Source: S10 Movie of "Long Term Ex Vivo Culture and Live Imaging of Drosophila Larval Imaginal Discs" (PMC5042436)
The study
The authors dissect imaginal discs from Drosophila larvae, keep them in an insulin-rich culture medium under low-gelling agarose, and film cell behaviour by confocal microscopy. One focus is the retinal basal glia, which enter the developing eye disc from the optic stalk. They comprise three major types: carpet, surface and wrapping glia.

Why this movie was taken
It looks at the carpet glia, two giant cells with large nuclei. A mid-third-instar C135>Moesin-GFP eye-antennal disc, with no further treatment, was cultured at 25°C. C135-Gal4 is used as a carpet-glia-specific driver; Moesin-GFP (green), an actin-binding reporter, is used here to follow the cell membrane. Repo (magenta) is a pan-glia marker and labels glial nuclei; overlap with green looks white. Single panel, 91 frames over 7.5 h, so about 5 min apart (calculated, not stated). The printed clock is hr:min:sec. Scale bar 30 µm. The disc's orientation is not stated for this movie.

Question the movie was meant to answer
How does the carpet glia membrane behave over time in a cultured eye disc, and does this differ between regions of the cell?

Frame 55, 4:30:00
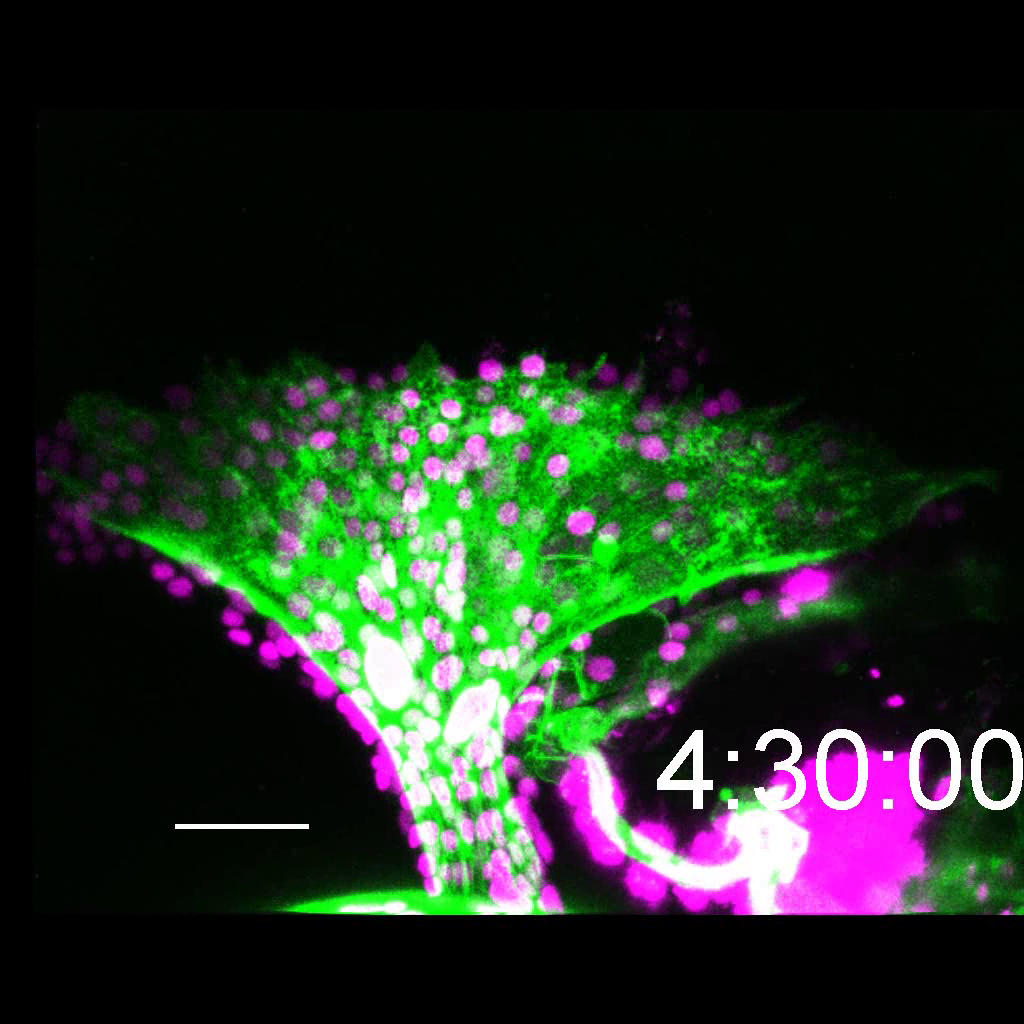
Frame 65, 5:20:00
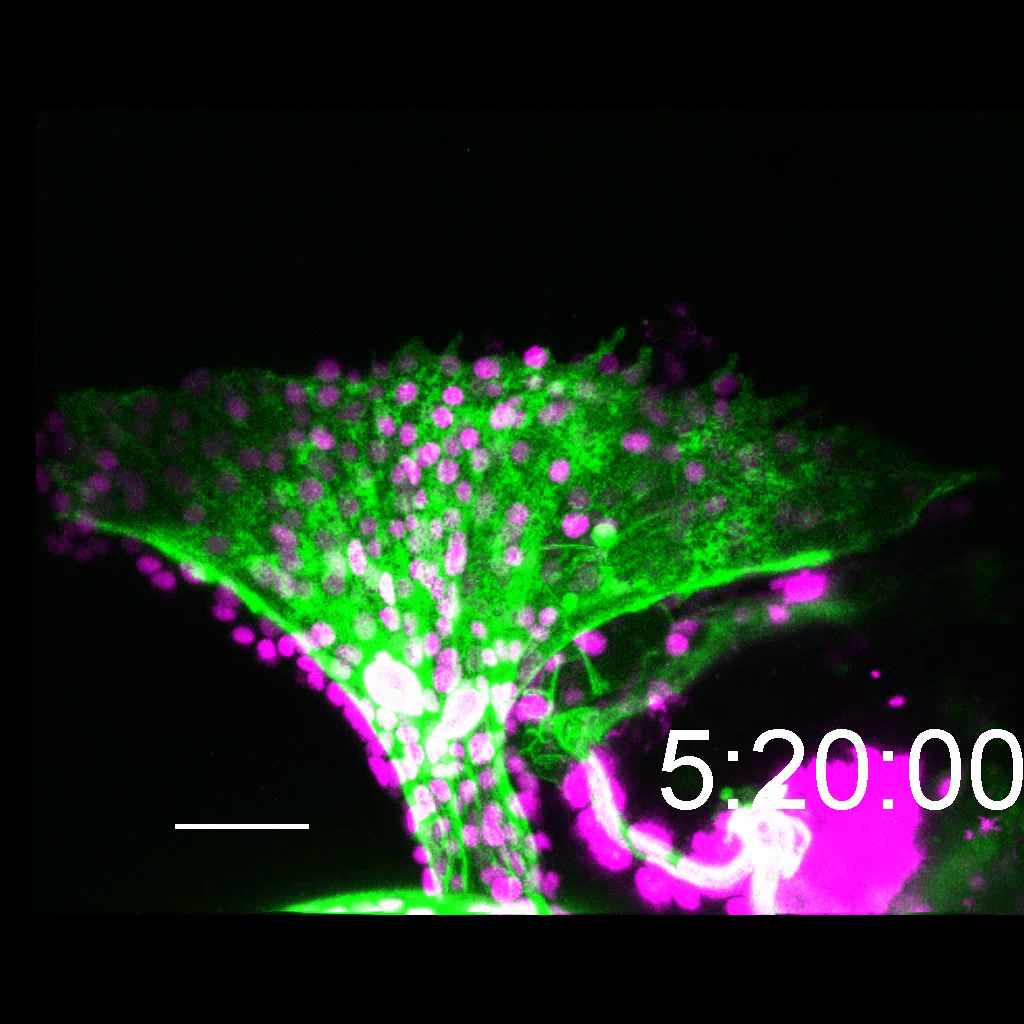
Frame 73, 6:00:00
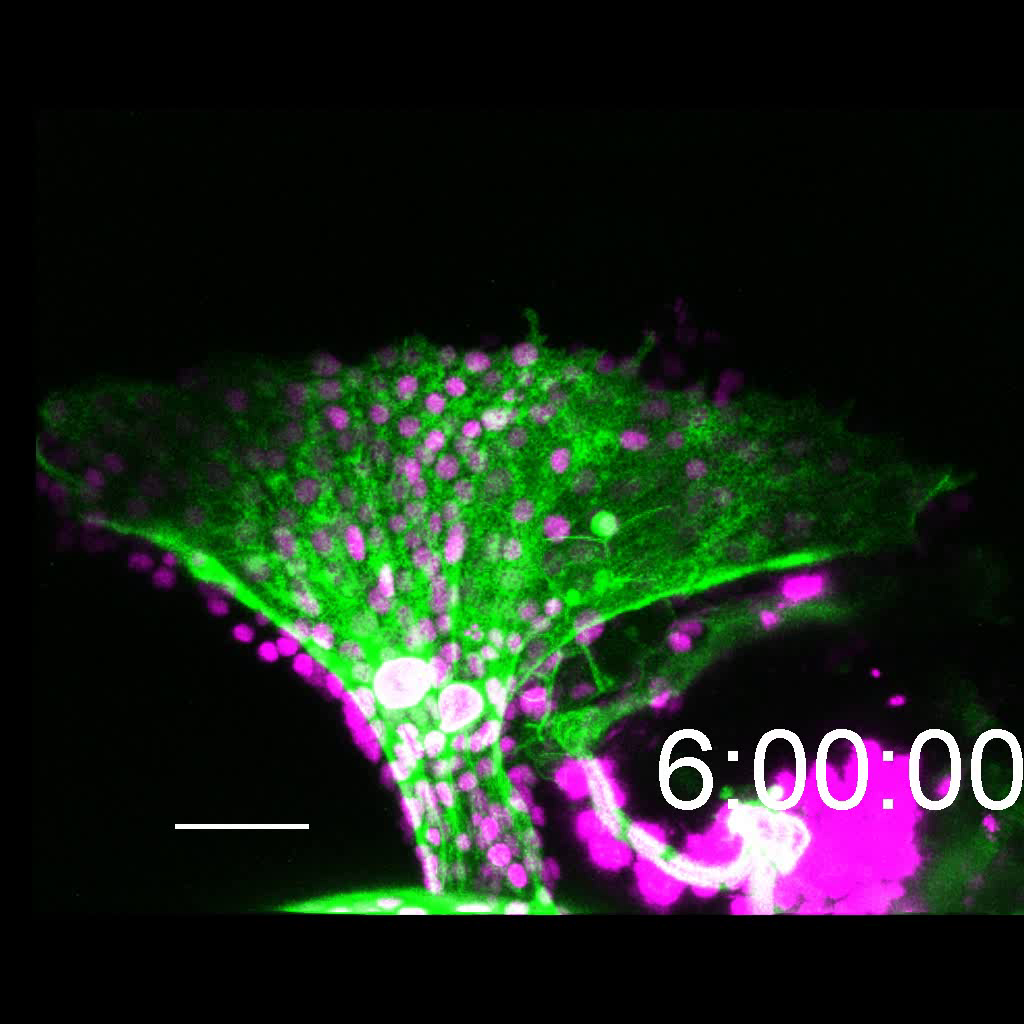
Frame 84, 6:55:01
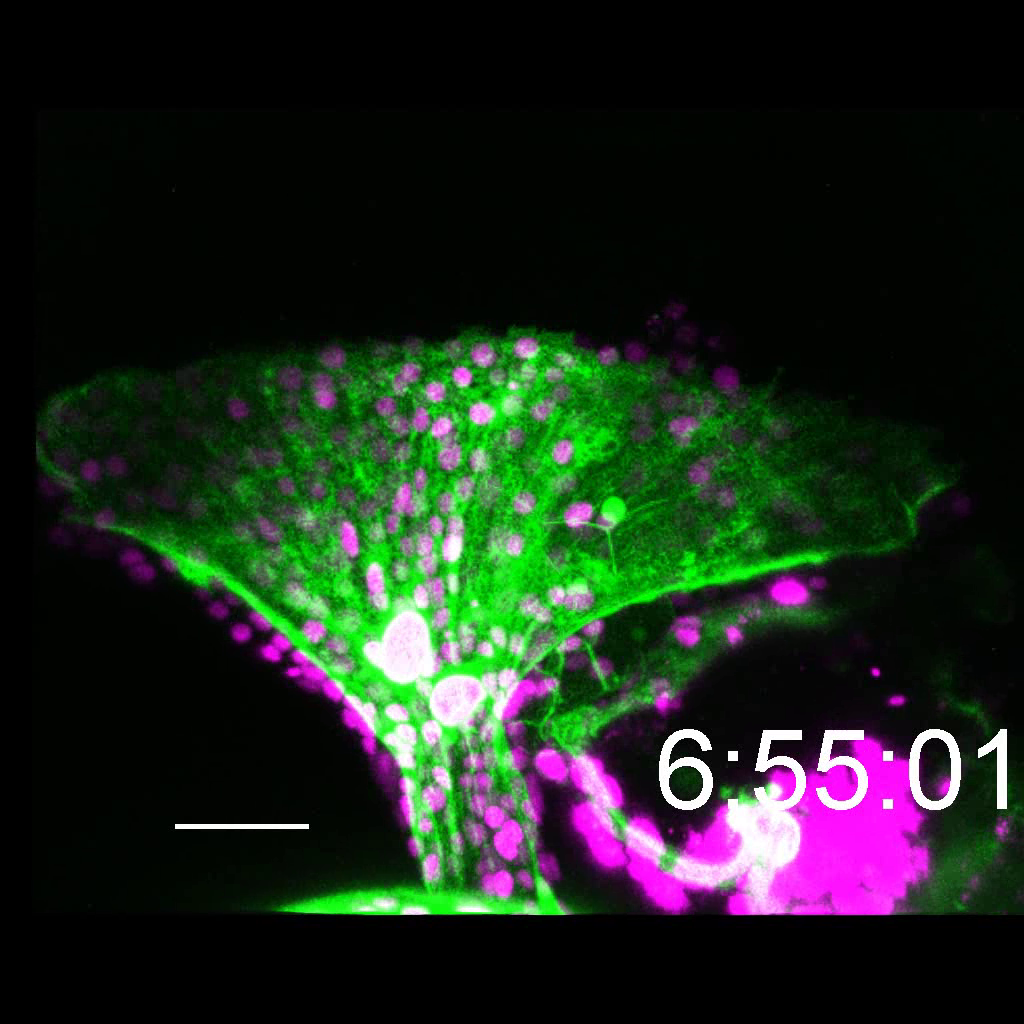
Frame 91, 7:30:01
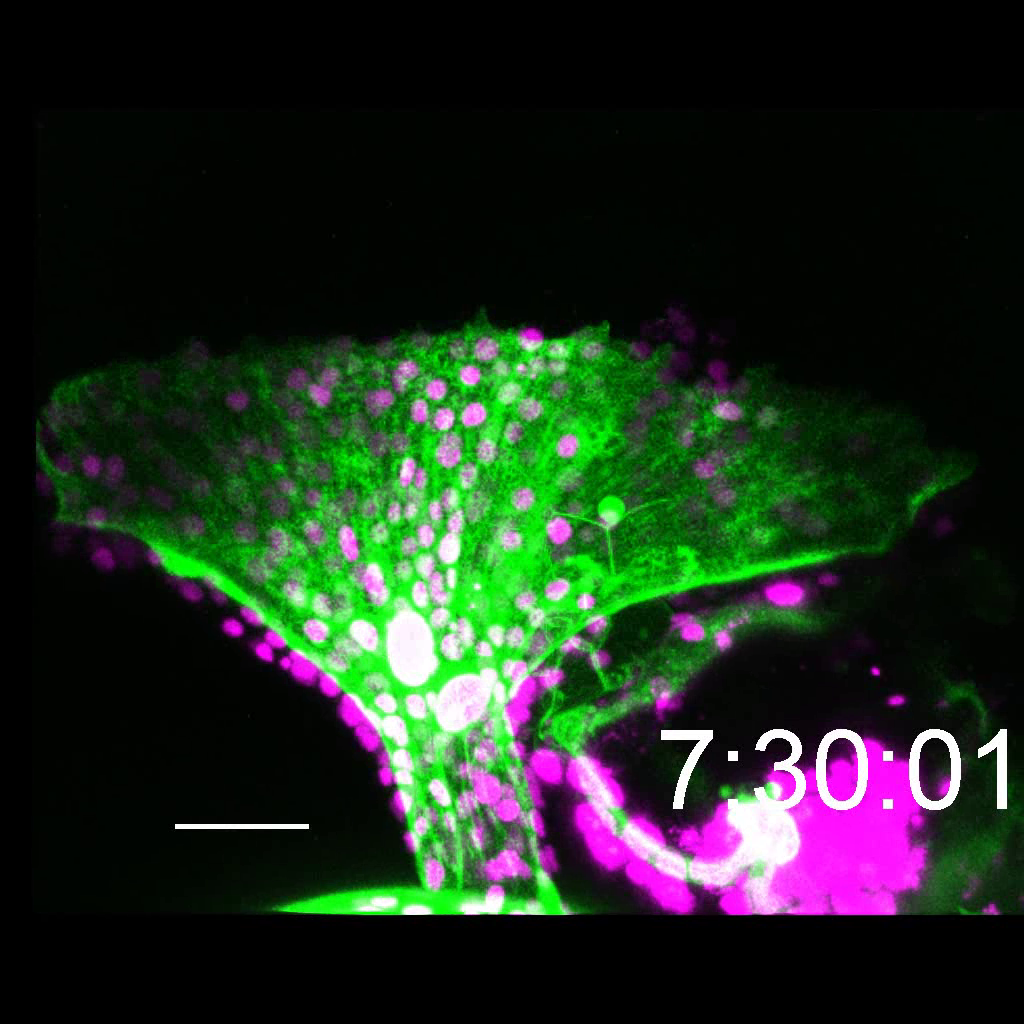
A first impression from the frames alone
A small glial nucleus shuttles along a process of the rounded, three-armed Moesin-GFP cell. Seen: the back-and-forth small nucleus of Notes 7 and 8 stays next to the rounded body. Its centre is about 11 µm away at 6:00, about 3-4 µm at 6:25, about 9 µm at 6:35, about 6 µm at 6:50 and about 12 µm at 7:00-7:30. Its path lies close to the thin, roughly 13 µm arm that the body sends toward the fan centre. Neighbouring nuclei do not make matching swings, so sample drift is a poor explanation. Inference: it may be a glial cell using the arm as a track, two touching cells pulling on each other, or a single cell whose nucleus moves between its soma and an arm, which would make the round body a swelling rather than a separate cell. The notes described the nucleus and the body separately and did not link them.

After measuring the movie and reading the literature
A glial nucleus rocks back and forth
In one cultured fly eye disc, one glial nucleus swings back and forth by up to about 9 micrometres, but it was already swinging before a nearby round three-armed body came close and its path does not follow the arm, so the 'track' idea is not supported; up-and-down movement of nuclei is already reported for axon-wrapping glia in this tissue.

The first reader saw a Repo-positive nucleus swinging beside a round Moesin-GFP body with thin arms, and suggested that it runs along one arm, is pulled by the body, or belongs to the same cell. What follows rests on one nucleus, one body and one disc. Depth, cell outline and glial subtype could not be tested in this flattened movie.

The swings are real. The nucleus-body distance was 10.5, 3.9, 9.0, 6.3 and 12.6 µm at 6:00, 6:25, 6:35, 6:50 and 7:30. The field hardly drifts. In 3 of 3 measured swings the nucleus moved 7.5-9 µm while 11-12 neighbours moved about 1 µm. Strong swinging is uncommon: 2 of 257 tracks passed the threshold, one of them this nucleus.

The proposed link to the arm is not supported. The nucleus was reversing from about 3:20, when the body was 10-15 µm away, and kept doing so as the body moved 15.6 µm past it. Late in the movie it ran at 30 degrees while the arm averaged -4 degrees, and it went from 6 µm above to 4 µm below the arm's line. Its swings do not correlate with the body's motion. Two results lean the other way: it was within 3 µm of the arm's line in 16 of 22 late frames, and moved more along the arm than across it. Passing near a line it crosses at a shallow angle would give both.

A fainter Repo nucleus stays within about 4 µm of the body from frame 54. It may be the three-armed cell's nucleus; a projection cannot prove that. Its vertical motion correlates modestly with the swinging nucleus, so jostling remains possible.

Reversing nuclei were seen by eye in 2 of 4 other movies, one nucleus each: S6 and S8, where a wrapping-glia nucleus reverses along its own long axis. No surface-glia track of 270 in S7 passed the threshold. The source abstract says wrapping-glia nuclei migrate up and down along axons, and PMC6107658 reports the nucleus moving up and down inside single labelled wrapping glia.

I therefore favour independent movement of this nucleus (about 80%), most likely a wrapping glia showing a known behaviour (about 55%). The subtype is inferred. A rough measure of fibre direction (77-80 degrees) does not match the nucleus's axis, so alignment with axons is not shown. What remains unexplained is the round three-armed body itself.

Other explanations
1. N1 uses the left arm as a track: about 8%. For: within 3 µm of the arm's line in 16 of 22 late frames; more movement along than across it. Against: about 34 degrees mismatch, both sides of the line visited, swings when 9-10 µm from the line and before the body was near. Depth untested. 
2. Two touching cells pull on each other: about 5%. For: neighbours in projection. Against: no body-N1 correlation. N1-N2 correlation (r 0.53 in y, shift-null 95% 0.38, one of four tests, noisy tracker) leaves local pushing open. 
3. One cell, with N1 as its nucleus and the sphere a swelling: about 7%. Against: separation varies over 4-16 µm while the arm junction moves steadily; N2 stays close to the body and is the better candidate. N2's membership is itself untested. 
4. N1 is a surface glia or other Repo+ cell moving by itself: about 20-25%, included in the 80% for independence. 0 of 270 C527+ tracks in another disc passed the swing threshold, which mildly disfavours surface glia. 
5. Drift, focus or tracking error: under 3%.

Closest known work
PMC6107658 (opened), also filmed in ex vivo cultured eye discs: single flp-out wrapping glia extend membrane towards the optic stalk 'with its nucleus move up and down in the cell' (Supplementary Movie 1 and Supplementary Fig 5, not viewed). Same: to-and-fro nuclear movement in a retinal basal glial cell. Different: labelled single-cell membrane, known subtype, no three-armed body, no swing numbers in the passages read. 
PMC5042436 (source, opened): states the behaviour for wrapping glia; does not describe this cell. 
PMC7595039 (opened, passages): surface glia lie both apical and basal to the carpet membrane, wrapping glia form apically; so N1 and C135-labelled structures could lie in different layers. No swinging nuclei in the passages read. 
Left as new: only the amplitude and timing of one nucleus, and an unidentified body. Other search hits were seen as openings only.

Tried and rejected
Drift. Arm as track: angle and offset. Body-N1 coupling with circular-shift null. Regular oscillation. 
Unreliable and flagged: local green texture axis, contaminated but contrary to axon alignment. A check's Laplacian trackers were wrong (filter misapplied to the stack); only its N1 and body centroids are used. The corrected N2 tracker followed N1 before about frame 43, so the N2 correlation uses frames 48-91. S8 population counts are inflated (about 204 detections per frame, possible grid features and identity swaps). The 177 and 257 automatic tracks include fragments of N1 and some non-glial detections. N1's displacement in frames 27-30 was not checked by eye frame by frame and is not used.

